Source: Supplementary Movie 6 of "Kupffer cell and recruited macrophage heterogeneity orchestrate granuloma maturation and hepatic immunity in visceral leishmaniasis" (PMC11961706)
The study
The authors infect mice intravenously with the parasite Leishmania infantum and follow the liver over weeks. They study Kupffer cells (the resident macrophages of the liver sinusoids), macrophages derived from blood monocytes, and granulomas, which are clusters of macrophages and other immune cells.

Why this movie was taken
It is part of a check on the state of the liver blood vessels during infection. The surgically exposed liver of a living, anaesthetised wild-type mouse is filmed by intravital confocal microscopy 6 weeks after infection (the late stage). Antibodies were injected into the blood: anti-Ter119 labels red blood cells (red), anti-F4/80 labels macrophages (green), and anti-CD31 labels the vessel lining, showing the sinusoids (blue). Single panel; the printed clock runs from 0 to 1 min 18 s over 79 frames, so about 1 s per frame. Scale bar 100 µm. Companion movies show 3 weeks after infection.

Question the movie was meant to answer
Where are red blood cells found in the infected liver, and how do they move in its different regions?

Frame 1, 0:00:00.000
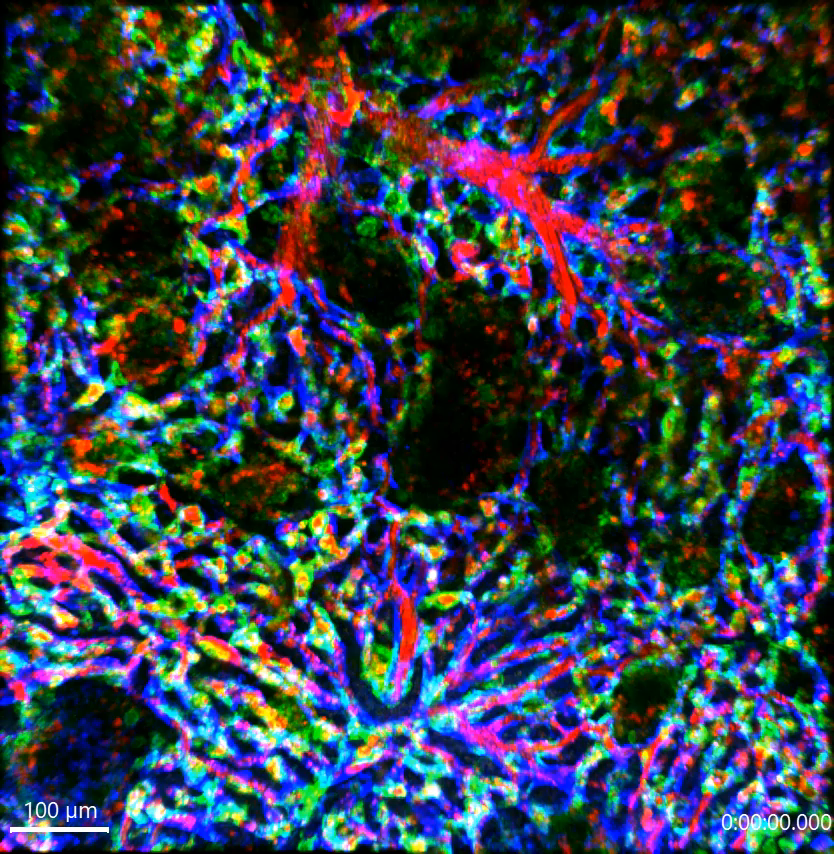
The liver is a low-pressure blood filter. Blood normally enters from portal venules, passes red cells almost in single file through sinusoids between hepatocyte plates, and drains into central veins. Kupffer cells sit in these channels, capturing microbes and worn red cells. At 6 weeks of *L. infantum* infection, granulomas may have displaced or compressed sinusoids; the movie will test which regions still carry flowing red cells and where they are held up.

Perfusion already looks uneven. Ter119-labelled red cells fill branching larger vessels, where their streaked signal suggests rapid flow, though one frame cannot prove motion. In the lower part of the tissue, CD31-lined sinusoids remain dense and converge on what is probably a draining venule. F4/80-positive macrophages crowd many sinusoids, and their overlap with Ter119 could mean attached or engulfed red cells, or simply cells stacked in depth.

Between these networks lie rounded areas, some about 100 µm or more across, with little CD31 inside and sinusoids skirting several of their edges. They are probably granulomas, although blood-borne antibodies would also label poorly perfused tissue weakly. Several still contain scattered Ter119 spots, and one in the close-up is partly ringed by red cells. Whether these are trapped, extravasated or slowly moving cells, or ingested fragments, is still open.

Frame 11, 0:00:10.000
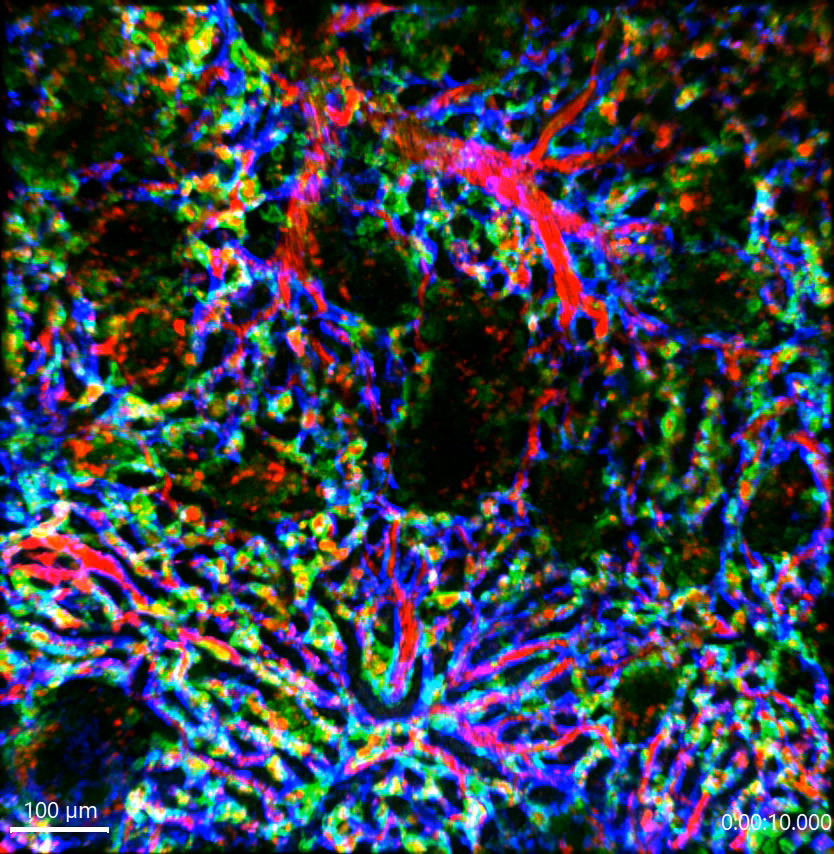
Blood flow and Ter119 signal now separate into two behaviours. In the large branching vessels, red-cell streaks rearrange from frame to frame while the trunks stay filled, so new cells keep passing through. This supports the earlier reading of flow, but cells can travel too far in 1 s to be tracked individually, so direction remains unproven.

In narrow sinusoids, filling is intermittent. A channel skirting the large CD31-poor area carries more red cells at 10 s than at the start, and columns shift among the radial sinusoids in the lower tissue. Uneven cell spacing, pressure differences between branches or brief plugging could cause this, with small focal shifts contributing.

Inside the probable granulomas, by contrast, many Ter119 spots and clusters hold their positions throughout, including the group partly ringing one lesion. They are not part of fast circulation; trapped cells, extravasated cells and engulfed remnants all remain possible. The F4/80-positive macrophages and the sinusoidal framework show no clear rearrangement, so over these seconds it is blood content that changes, not tissue structure.

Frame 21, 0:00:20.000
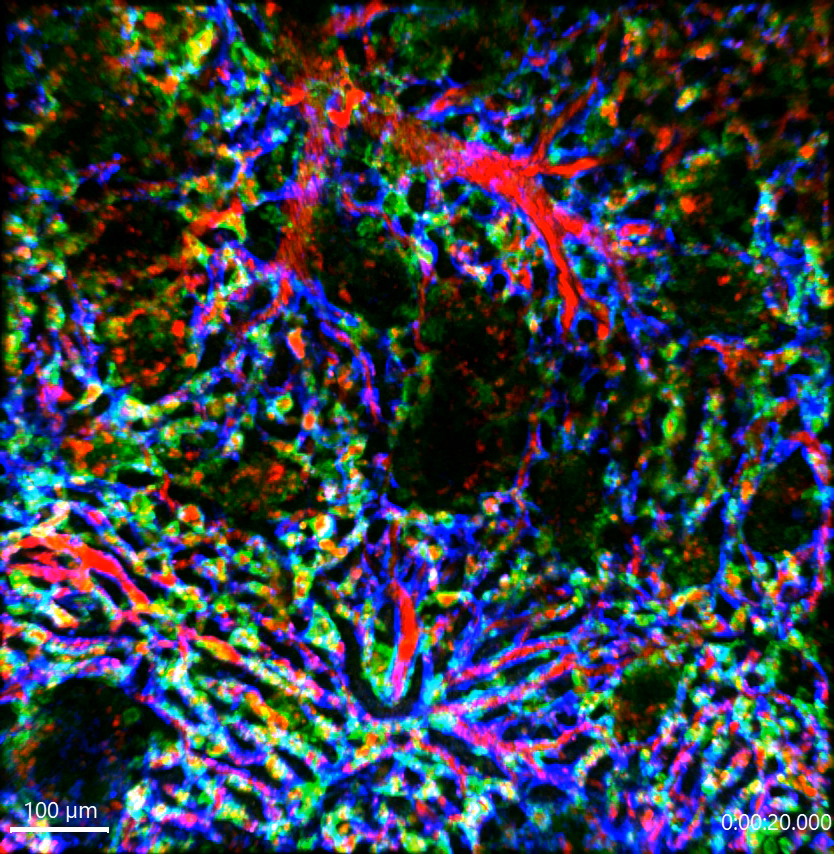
Flow through sinusoids beside the largest probable granuloma is intermittent, even while the nearby trunk stays supplied. The channel along its edge, packed with Ter119-labelled cells at 10 s, breaks into segments over the next few seconds; its upper part is nearly empty by 18 s, while red cells remain or reappear lower down. The earlier filling was therefore a passing column, not a lasting opening. CD31 still outlines parts of this route, arguing against loss of the vessel. Uneven sharing of red cells at branch points, or brief plugging upstream, probably causes the gaps. A thin sinusoid on the opposite edge keeps red cells except for a gap of about 1 s near 15 s.

Elsewhere red cells are stacking up. In an already packed vessel at the lower left, the dense column lengthens by roughly 40 µm by about 15 s, filling a stretch where cells still came and went earlier. Arrival has probably exceeded outflow there; what holds the cells back is not visible.

In the large trunk, streaks keep rearranging. Its distal limb looks thinner and split at 20 s, but this appears only in the last frame and could reflect a plasma gap or a small focal shift. Inside the lesion, scattered Ter119 spots do not follow these swings, which supports their separation from through-flow without showing whether they are intact cells or engulfed remnants.

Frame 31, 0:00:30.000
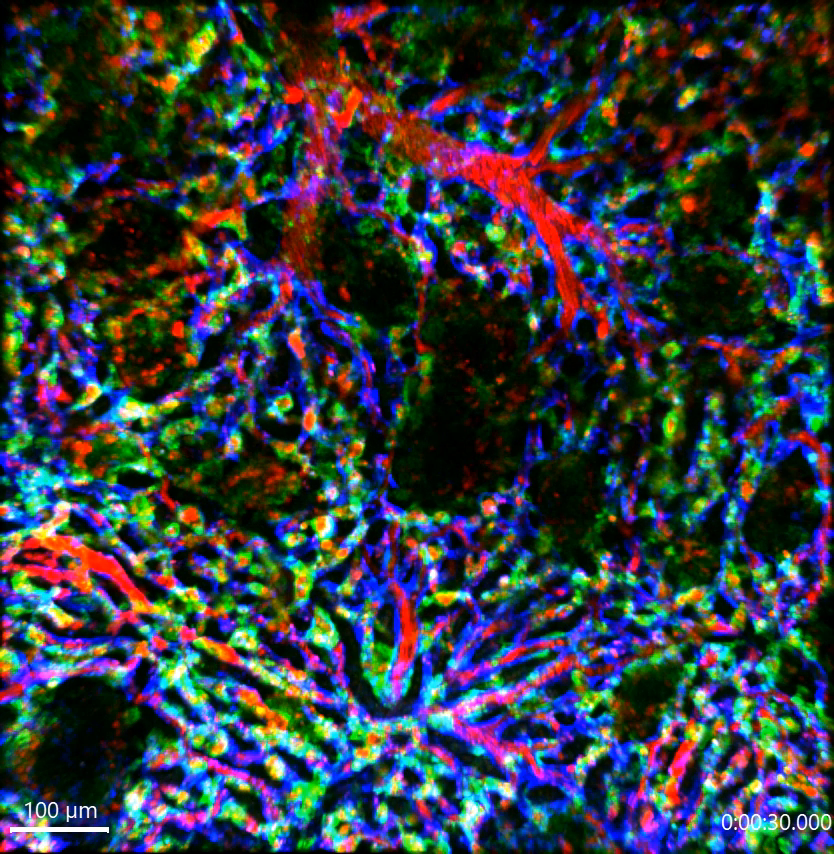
Red cells suddenly pack a group of sinusoids at the lower right, far from the largest probable granuloma. The group fills with dense Ter119 columns within about 1 s, at 26 s, and the main column, some 60 µm long, keeps the same density to 30 s. A surge from a feeding branch or slowed outflow could explain this; a focal shift is less likely, because neighbouring F4/80-positive macrophages look the same before and after.

The large trunk keeps carrying blood. Its distal limb, thin and split at 20 s, is broad again by 22 s, so the split was a brief gap in red cells or a focal shift rather than a lasting blockage. The fine oblique stripes in its Ter119 signal keep changing, as expected when cells move during the scan.

Along the granuloma's edge, the channel that still held red cells at 20 s thins, carries another short burst at about 26 s, and has lost most of it by 30 s, while CD31 persists. Rim flow is therefore still pulsed rather than closed.

Left of the granuloma, compact bodies positive for both Ter119 and F4/80 stay put, as do the spots inside it. The bodies are probably red cells held or engulfed by macrophages, though overlap in depth is possible.

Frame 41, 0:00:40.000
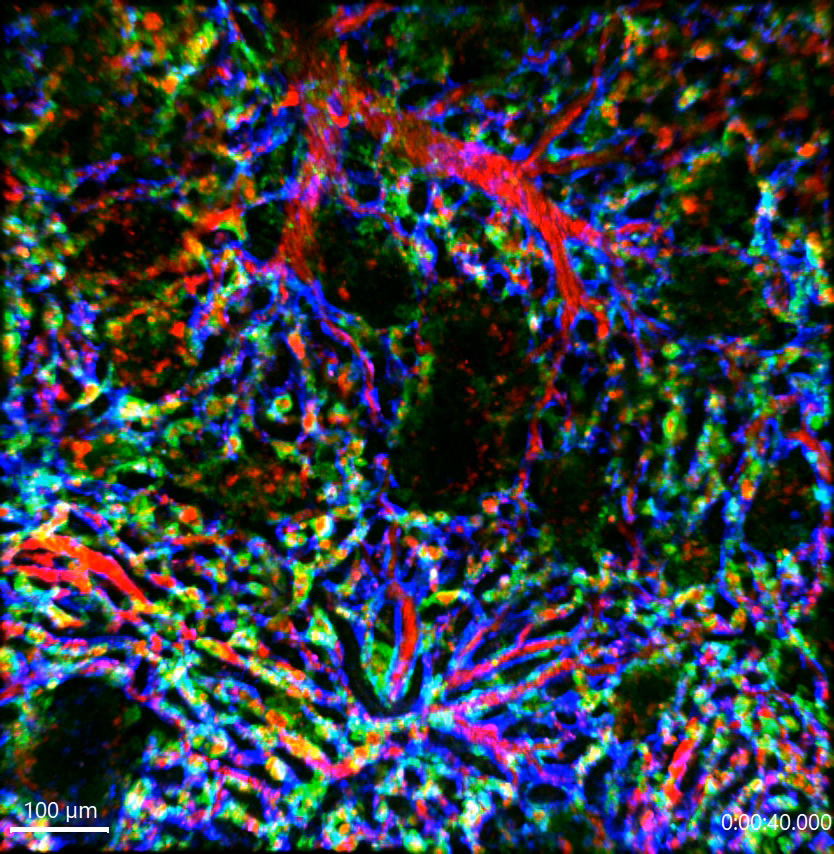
Red cells are now held in some sinusoids while they keep passing through others. At the lower right the surge only partly clears: slimmer neighbouring columns break up, but the main column of about 60 µm keeps the same outline and density for 14 s, so its cells are probably stalled. Below the radial convergence a second hold-up forms: Ter119 in a macrophage-lined channel more than doubles between about 35 and 39 s and then stays high. CD31 weakens there over the same seconds, so a small change in depth may contribute.

Both rim sinusoids of the largest probable granuloma are perfused in pulses. The right edge channel carries a few red cells at 33 to 34 s, thins again, then holds a broken column at 40 s. The thin left sinusoid stays mostly filled until it abruptly loses over half of its Ter119 signal at 39 s, a gap still too short to call a lasting switch of supply. CD31 outlines much of both routes, so blood content changes while the vessels remain.

The large trunk and its left limb stay filled and their streaks keep rearranging. A side branch at the trunk's bend thins from about 31 to 37 s and recovers, and the stem beyond the left limb falls to about half its earlier filling in the last seconds. Uneven sharing at branch points probably explains both. Spots inside the lesion stay put.

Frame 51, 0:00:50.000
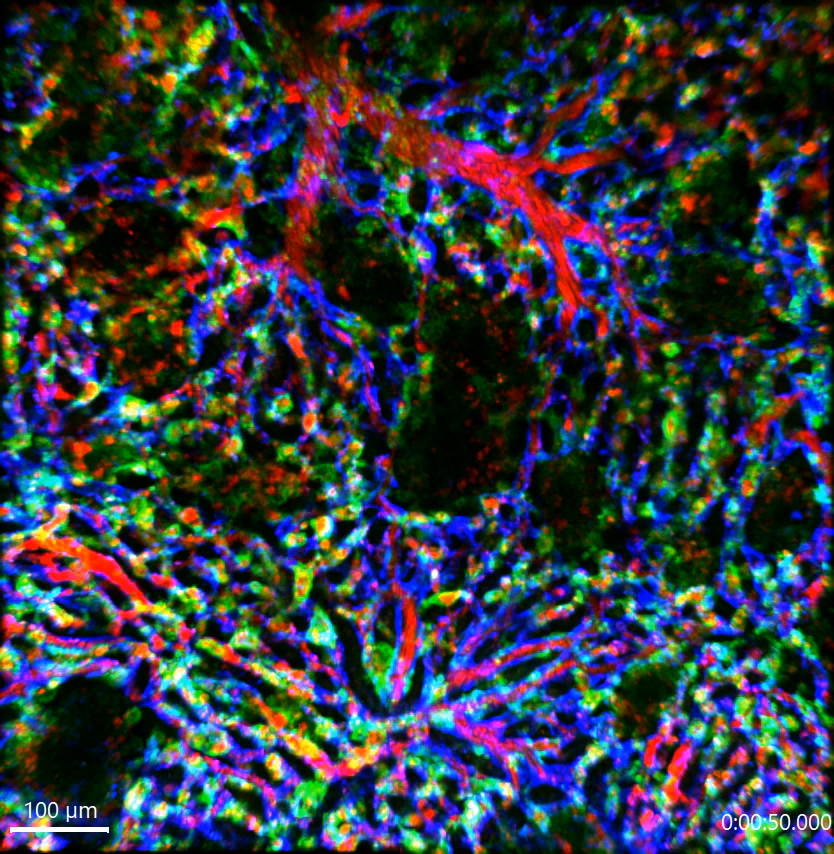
Sinusoids beyond the trunk's left limb are running short of red cells while the trunk itself stays full. The stem below that limb, densely filled for most of the first 35 s, is almost empty from about 41 to 43 s and afterwards only partly refilled, and its continuation carries about half its earlier Ter119 or less. CD31 still outlines this fan clearly, so the vessels remain in view. Because the parent vessel never empties, altered sharing of cells at the branch point or a partial plug at its mouth looks more likely than failing supply.

Branches at the trunk's bend do not all follow this. The lower of two neighbouring side branches fills from about 41 s and stays filled, while the upper flickers from second to second; a branch running down and to the right also gains cells by 47 to 50 s.

Around the largest probable granuloma, the left edge sinusoid refills by 43 to 44 s, so its gap lasted only a few seconds. The broken column in the right edge channel thins over the same time and returns weakly. The rim therefore still receives blood in short passages.

The main packed column at the lower right is unchanged, now held for about 24 s, and the channel below the convergence stays dense. Spots inside the lesion again keep their positions.

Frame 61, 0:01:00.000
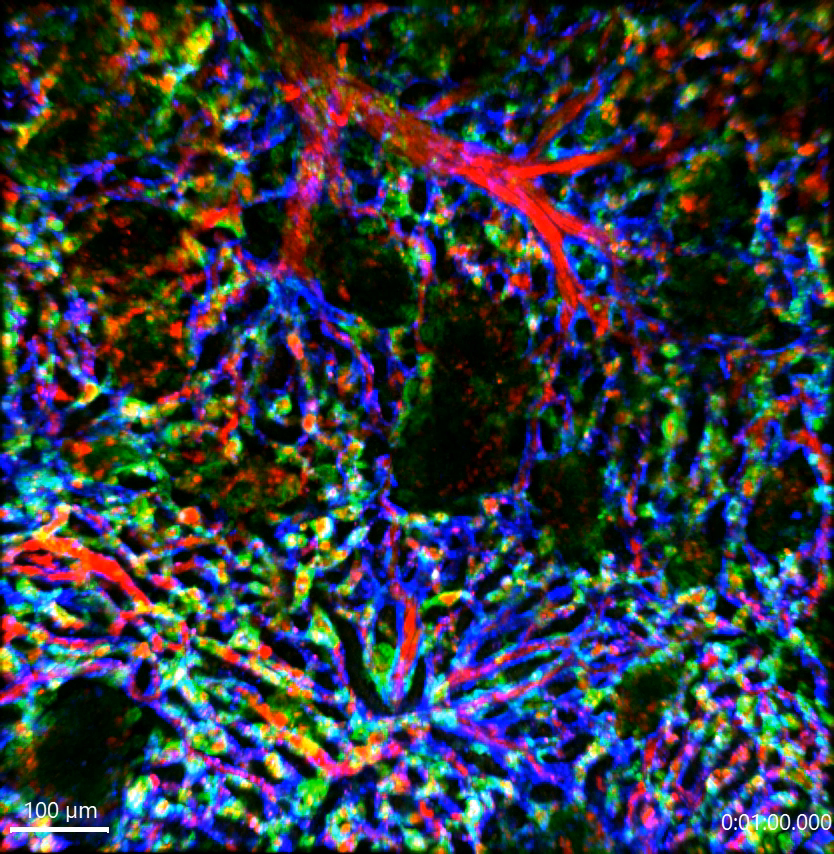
A long hold-up of red cells ends abruptly. The main packed column at the lower right keeps its density to 53 s, after about 27 s in place, and is gone by 54 s, leaving scattered cells between F4/80-positive macrophages; a looser neighbouring column breaks up over the next few seconds. The cells were therefore probably held reversibly, as if a plug gave way, rather than clotted or permanently trapped. A focal shift is unlikely, because the neighbouring macrophages barely change across that second. By contrast, the channel below the convergence stays dense, so not every hold-up releases.

The fan beyond the trunk's left limb continues to lose red cells. Its stem is nearly empty at 52 s, receives a short refill at 57 to 58 s and is empty again at 60 s, while CD31 still marks its walls. The large trunk remains filled, which favours local control of red-cell distribution over a general drop in supply.

Elsewhere filling changes without a common rhythm. A sinusoid between the CD31-poor areas on the right gains a red-cell column by about 54 s and keeps it to 60 s, and the thin branch running down and to the right flickers, ending nearly empty. Spots inside the largest probable granuloma still hold their positions over these seconds.

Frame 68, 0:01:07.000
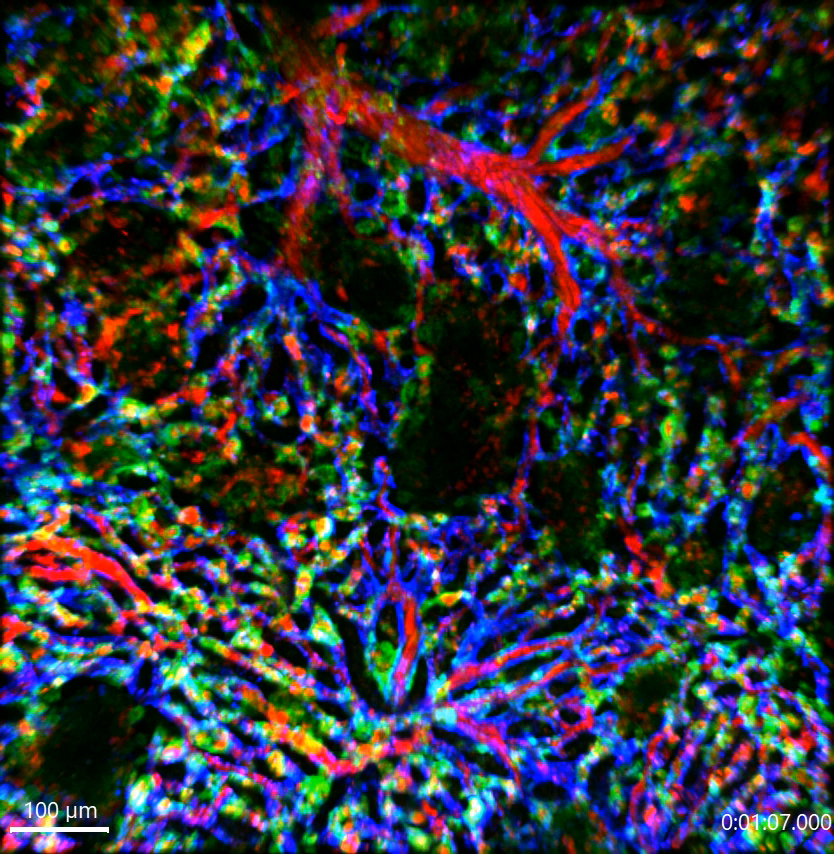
Red cells gather at new places on both sides of the field while the large trunk stays full. Farther down on the right, the column between the CD31-poor areas persists, and a dense cluster builds at its lower end from about 63 to 67 s. Cells are probably arriving faster than they leave, perhaps at a narrowing beside the small lesion. Beside the lesion partly ringed by red cells, Ter119 also builds from about 60 s and has nearly doubled by 67 s. That area has by now shifted by up to 10 µm, so part of the gain may be a change in depth.

The thin branching route beyond the trunk's distal limb receives cells only in bursts, with its fork bright at 63 and 67 s and sparse in between. The right edge channel of the largest probable granuloma refills from about 64 s, showing that this rim route is still open.

The fan beyond the left limb, in contrast, now stays empty of red cells while its CD31-lined walls remain clear. Blood is reaching some beds and bypassing others from a vessel that never empties, although the direction of flow remains unproven. Spots inside the largest lesion again stay put despite the refilled rim.

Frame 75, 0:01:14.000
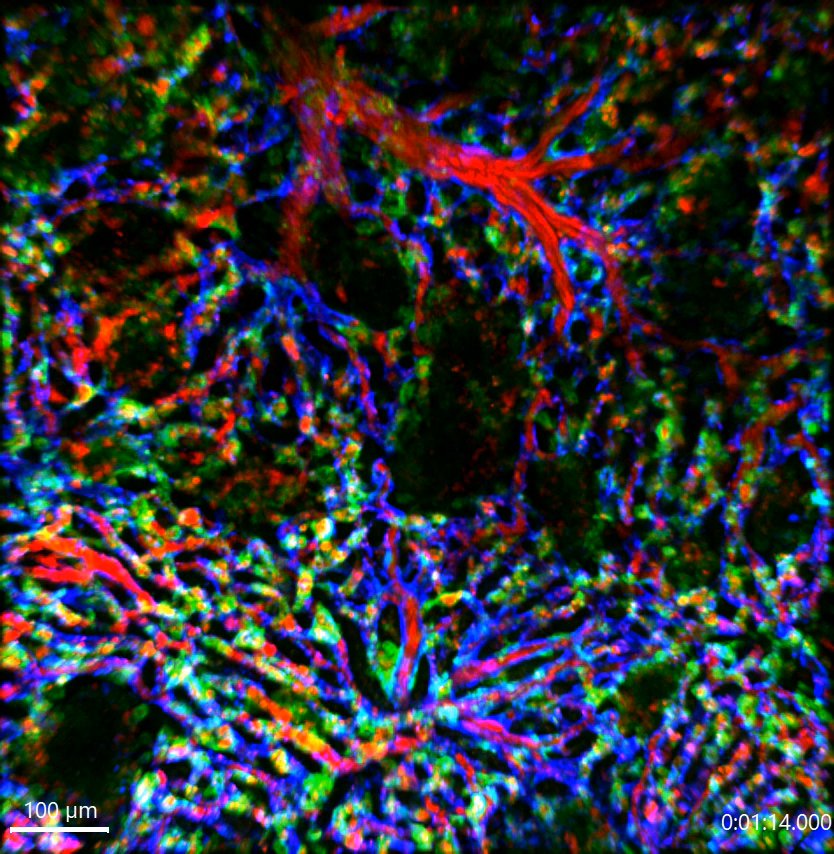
Red cells pass through the thin route beyond the trunk's distal limb in bursts. Its Ter119 column breaks up after 67 s, and by 70 s both the stretch nearest the trunk and the outer fork have largely emptied; both refill by 74 s. The two parts flicker without a consistent order at about one frame per second, so this does not settle which way blood flows. Side branches at the trunk's bend also keep changing from second to second.

The dense cluster beside the small lesion loses its column abruptly at about 71 s, so that hold-up was also reversible, although some cells collect again at its lower end by 74 s. The right rim channel of the largest granuloma fills more densely from about 72 s, yet the spots inside the lesion stay put.

Other red cells remain held. The dense Ter119 beside the ringed lesion does not clear, the channel below the convergence stays packed, and packed sinusoids at the lower left keep their outline, which could mean stalled cells or steady replacement. The fan beyond the left limb is still empty. Slow movement of the tissue, now reaching about 14 µm on the left, makes small brightness changes there hard to read.

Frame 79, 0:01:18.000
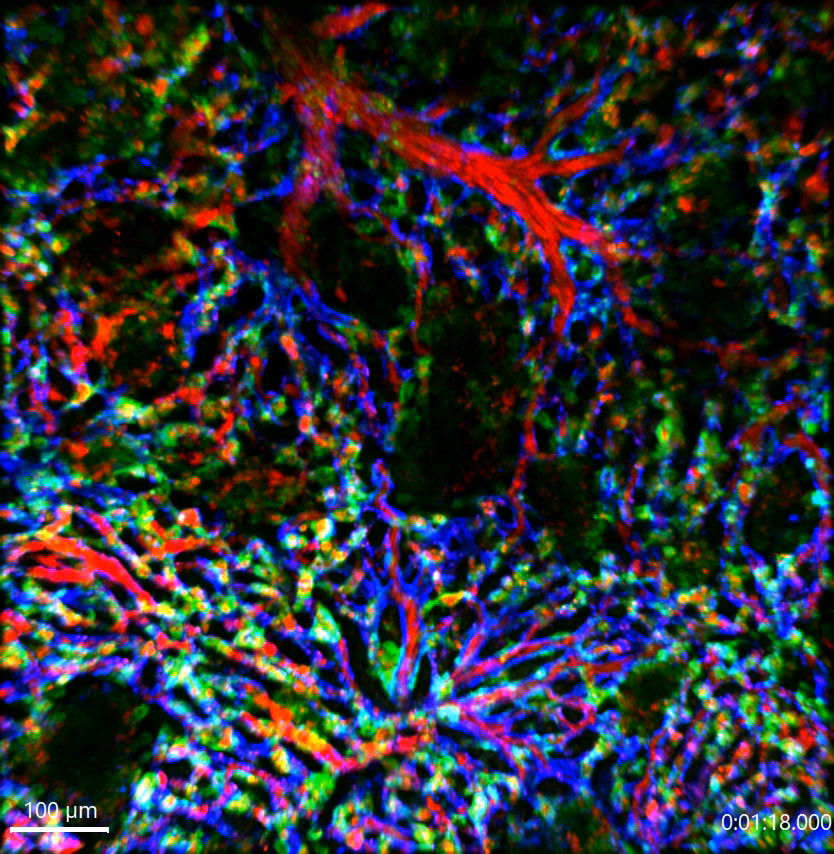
The large trunk keeps supplying blood as the movie ends, while flow through the smaller sinusoids stays patchy. Fresh streaks replace one another in its distal limb, and the thin route beyond it still receives broken bursts without a clear order. The fan beyond the left limb remains empty, and the limb itself now looks dimmer. The tissue there has shifted by up to about 16 µm, so a change in depth probably explains part of this last dimming, but the fan had already emptied before the larger shift.

The right rim channel of the largest probable granuloma stays supplied and becomes more continuous, yet the Ter119 spots inside do not move with it. Rim perfusion is therefore uncoupled from the lesion's interior. Compared with the start, only some of those spots still match; slow deformation, a change in depth or slow movement of the cells carrying them could each account for that.

The packed sinusoids at the lower left retain their outlines, unlike the changing trunk, which favours stalled or very slow cells over steady replacement, although their signal is too bright to show single cells. Overall, red cells stream through large vessels, pass intermittently through sinusoids, are held in a few of them, and do not flow through lesions. Whether the lesion signal is trapped, extravasated or engulfed cells stays unresolved.

